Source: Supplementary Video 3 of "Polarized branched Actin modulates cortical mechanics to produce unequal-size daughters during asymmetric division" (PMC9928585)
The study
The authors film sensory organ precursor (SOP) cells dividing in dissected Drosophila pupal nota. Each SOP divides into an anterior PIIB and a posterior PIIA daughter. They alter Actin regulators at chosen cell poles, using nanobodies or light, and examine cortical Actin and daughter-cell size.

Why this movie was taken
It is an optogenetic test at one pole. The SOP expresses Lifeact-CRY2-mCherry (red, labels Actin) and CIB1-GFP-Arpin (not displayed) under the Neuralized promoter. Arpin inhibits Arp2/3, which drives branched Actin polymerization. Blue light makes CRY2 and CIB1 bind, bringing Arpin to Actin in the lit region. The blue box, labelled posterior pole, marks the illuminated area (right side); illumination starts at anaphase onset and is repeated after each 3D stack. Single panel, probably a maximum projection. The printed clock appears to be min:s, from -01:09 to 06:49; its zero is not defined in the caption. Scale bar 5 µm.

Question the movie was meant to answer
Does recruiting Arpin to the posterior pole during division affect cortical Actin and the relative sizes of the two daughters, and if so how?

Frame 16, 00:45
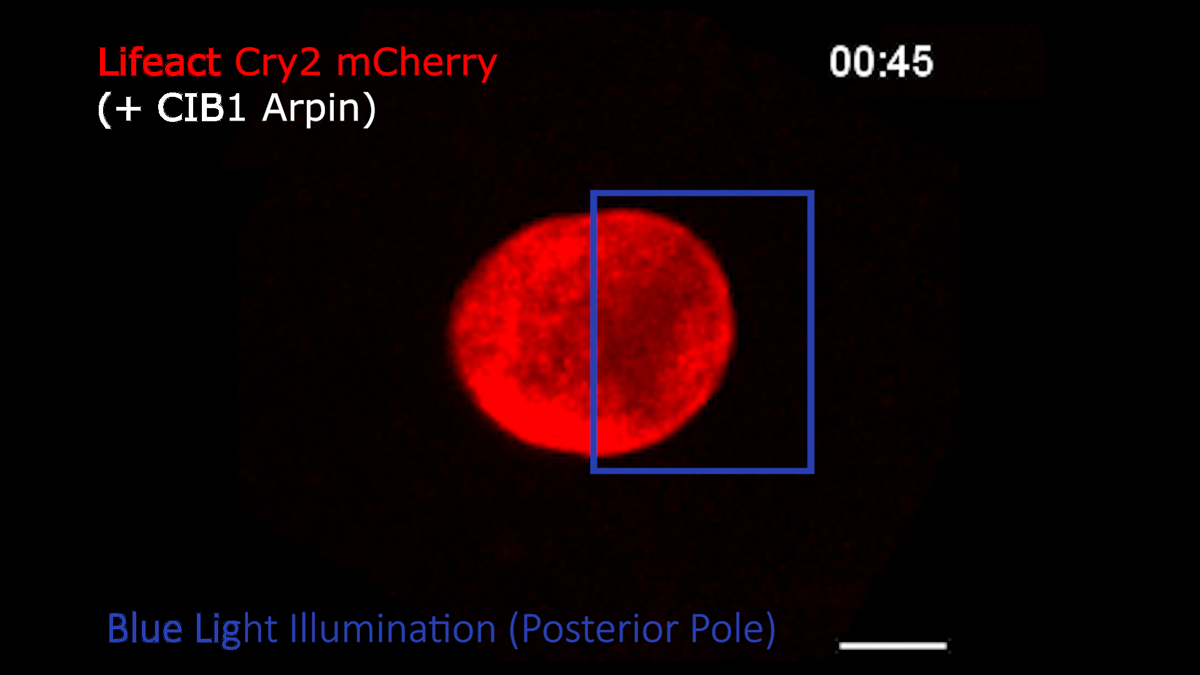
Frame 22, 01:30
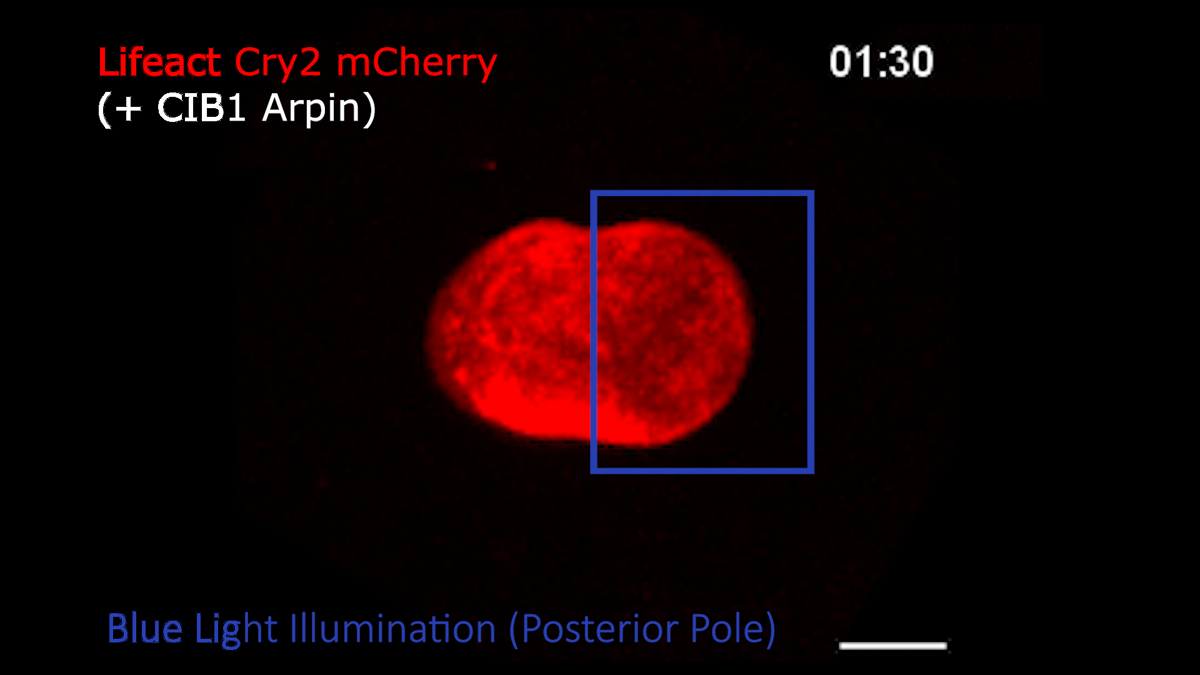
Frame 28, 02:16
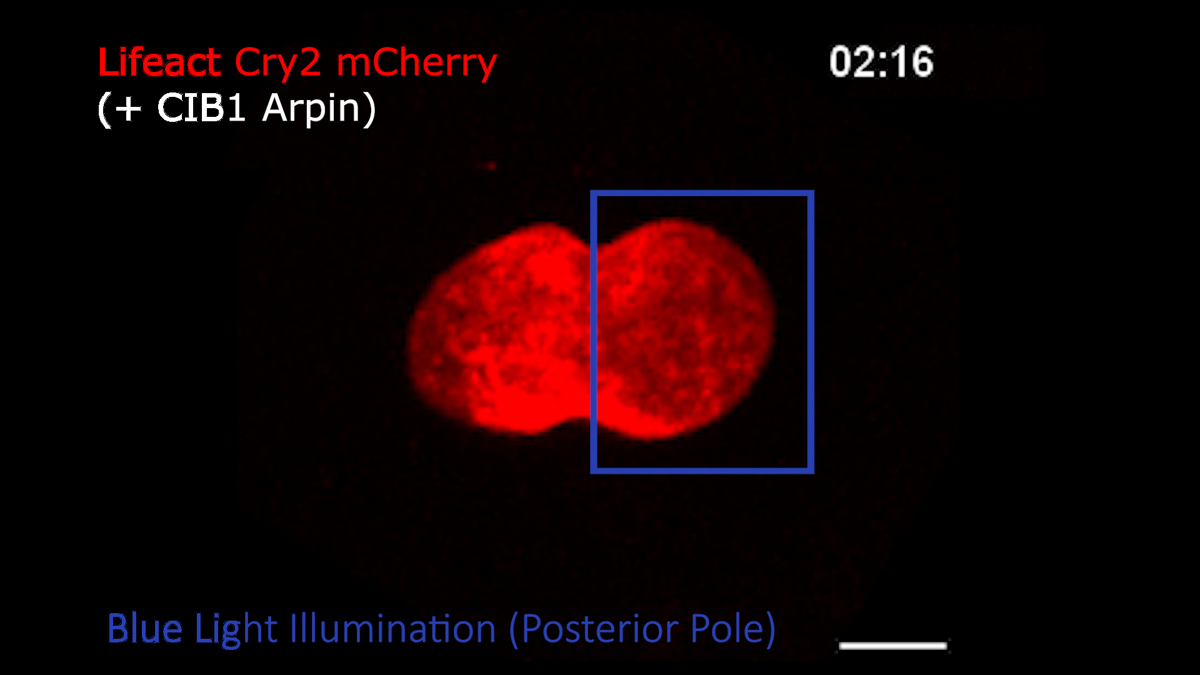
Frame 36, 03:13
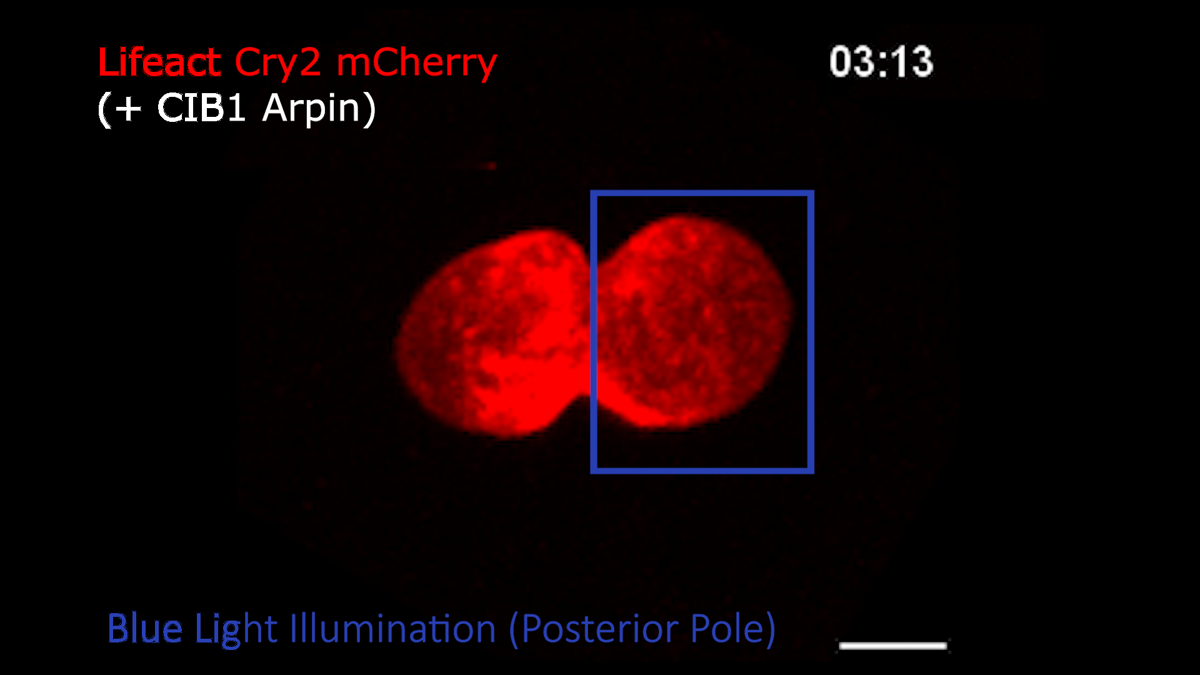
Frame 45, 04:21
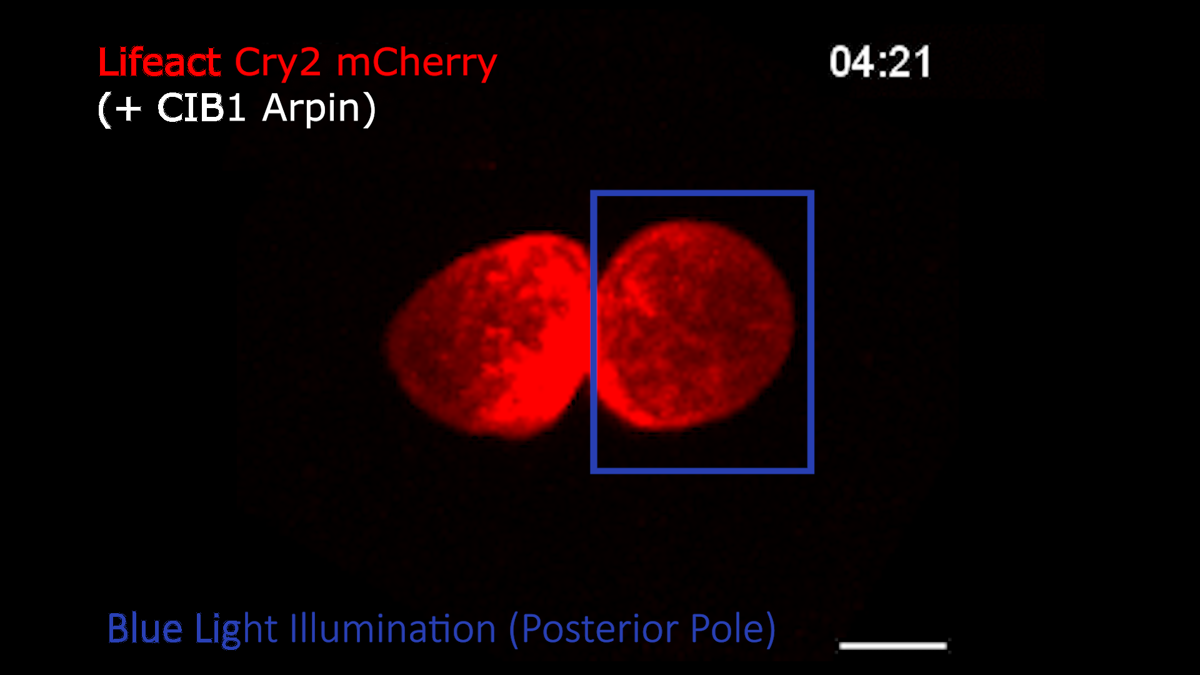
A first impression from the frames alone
The lit posterior pole falls to the anterior Actin level and the division comes out nearly equal. Seen: the posterior Lifeact rim drops between about 00:45 and 02:16 and becomes as dim as the naturally cleared anterior tip. The two lobes then have nearly equal projected area and stay so to the end. Known: PIIA is normally the larger daughter, and the earlier notes measured a posterior lobe about 1.7 times the anterior one, with a brighter posterior rim, in the unmanipulated SOP. Inference: posterior Arp2/3-built Actin helps make PIIA larger, so that losing it shrinks the posterior share. Lost resistance does not produce a swollen posterior lobe, which argues against a simple picture in which a weaker cortex balloons under pressure. This is one cell, and its posterior cortex was already relatively weak before the light.

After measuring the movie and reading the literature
Weakening one pole's Actin evens out daughters
In the one filmed cell where light was used to bring an Actin-branching inhibitor to the rear of a dividing fly sensory precursor, that pole lost its extra Actin and the daughters came out nearly equal, which is the result the source paper itself reports across 22 cells with controls.

First the limits: one Arpin cell is on film, Arpin itself is not displayed, 3D volumes cannot be measured, and no Arp2/3-dead Arpin control was found. What the pixels show is the appearance; the cause rests on the paper's plotted controls.

A sensory organ precursor normally divides into a small anterior and a larger posterior daughter, and the posterior pole gathers extra cortical Actin after anaphase starts. Here blue light is meant to bring Arpin, an Arp2/3 inhibitor, to the posterior half. The reader saw the lit pole dim to the anterior level and nearly equal lobes.

That is confirmed in 1 of 1 cell. Before light the posterior tip is slightly dimmer (160 versus 179). The anterior tip clears first and the posterior 25 s later, leaving a brief posterior excess of 1.2-1.27. From 181 s the ratio averages 1.05, SD 0.06, so the match is approximate. Projected area P/A is about 1.06 by 181 s, averages 1.03 from frame 40 and ends at 0.99; 16 of 17 distinct late frames lie slightly above 1, though a cruder cut puts them slightly below. The same code gives 1.6-1.85 in the unmanipulated Video 1. Clipping is excluded at the tips; bleaching cannot explain the fall, since total signal rises during it, though it declines later.

The worry that this cell was already weak is answered: wild-type enrichment is near zero or negative before anaphase B.

The paper reports this result outright, citing this video, and Fig. 4e appears to show the same cell. Size ratio is near 1.38 without light (n=14) and with light but no Arpin (n=11), and about 1.0 with both (n=22). Metaphase plate position and Pon polarity are unchanged. One detail runs against a strictly local effect: the unlit anterior shoulder is also lower in the normalised Arpin linescan, so some spread of Arpin, or just normalisation, remains possible.

The causal half of the interpretation is therefore supported by the paper's controls. The mechanical half is not tested here. With two equally weak poles, pressure ballooning also predicts equal lobes. Stronger evidence is that sending Arpin or severing factors to the anterior pole enlarges the difference, from about 1.4 to 1.55-1.6. The authors' preference for bending rigidity over tension is a model fit. In a worm neuroblast, losing WAVE similarly cuts the ratio from 2.7 to 1.2, explained there by polymerization-driven expansion.

All that is left as possibly new is that the asymmetry seems to start and then be undone, in one cell with unreliable early cuts. The finding is real, is the paper's own result, and scores low.

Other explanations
1. Bleaching or light damage of the lit pole. Against: the unlit tip falls as far and 25 s earlier, summed signal rises during the fall; light without Arpin keeps size and posterior peak, n=11. For: summed signal declines late. Under 3% for the effect.
2. Construct expression alone. Against: no-light cells with the construct stay near 1.38, n=14. Under 3%.
3. Projection, tilt or cut artefact. Against: three thresholds agree and the same code finds 1.6-1.85 in Video 1; projected area tracks volume, R²=0.98. For: one 2D view, no z-stack. About 5% for this cell.
4. Spindle shift or polarity loss. Against: metaphase plate position unchanged and Pon still anterior. Under 5%.
5. Cell abnormal before light (reader's caveat). Against: pre-light P/A 0.89 fits the wild-type time course, about 0 to -20% until anaphase B (n=4). Caveat largely removed.
6. Arpin acts on both poles, not only the lit one. For: lower anterior shoulder. Against: whole-cell light gives only about 1.16. About 15% as a contributor; it changes locality, not the outcome.

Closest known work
PMC9928585 (source, opened): same experiment, apparently the same cell, same conclusion, n=22 with controls. Nothing of the reader's main claim is left as new.
PMC8885824 (opened passages): C. elegans Q.p neuroblast; Arp2/3 Actin enriched in the larger anterior daughter, and wve-1 loss drops the size ratio from 2.7 to 1.2 without moving the spindle. Same logic; differs in organism, whole-cell genetic loss rather than polar light, and proposes expansion by polymerization rather than bending rigidity.
PMC10331462 (abstract in search only): SCAR and Arp2/3 at the apical cortex of fly neuroblasts; delays Myosin clearance.
PMC5680339 (abstract in search only): Myosin flows and spindle geometry set physical asymmetry in fly neuroblasts.

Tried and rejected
Vertical-column furrow cut: hit a fixed limit before the furrow existed and jumped between x=584 and 602 later; replaced by the notch cut. P/A before about 75 s discarded (no furrow). My first reading of a 30-45 s lag was by eye; measured, it is 25 s. My first statement that tips simply match from 181 s is softened to 1.05, SD 0.06. Tip curvature: anterior tip more pointed at frames 45-49 (2.7-2.9 versus 3.45 µm) despite similar Actin, but depends on arc length and is gone by frame 64. Anterior-flank Actin: saturated, and a similar lopsided patch is seen in the no-light control. Video 2 ratios: furrow cut unstable (0.18 to 3.82 across thresholds), not used.

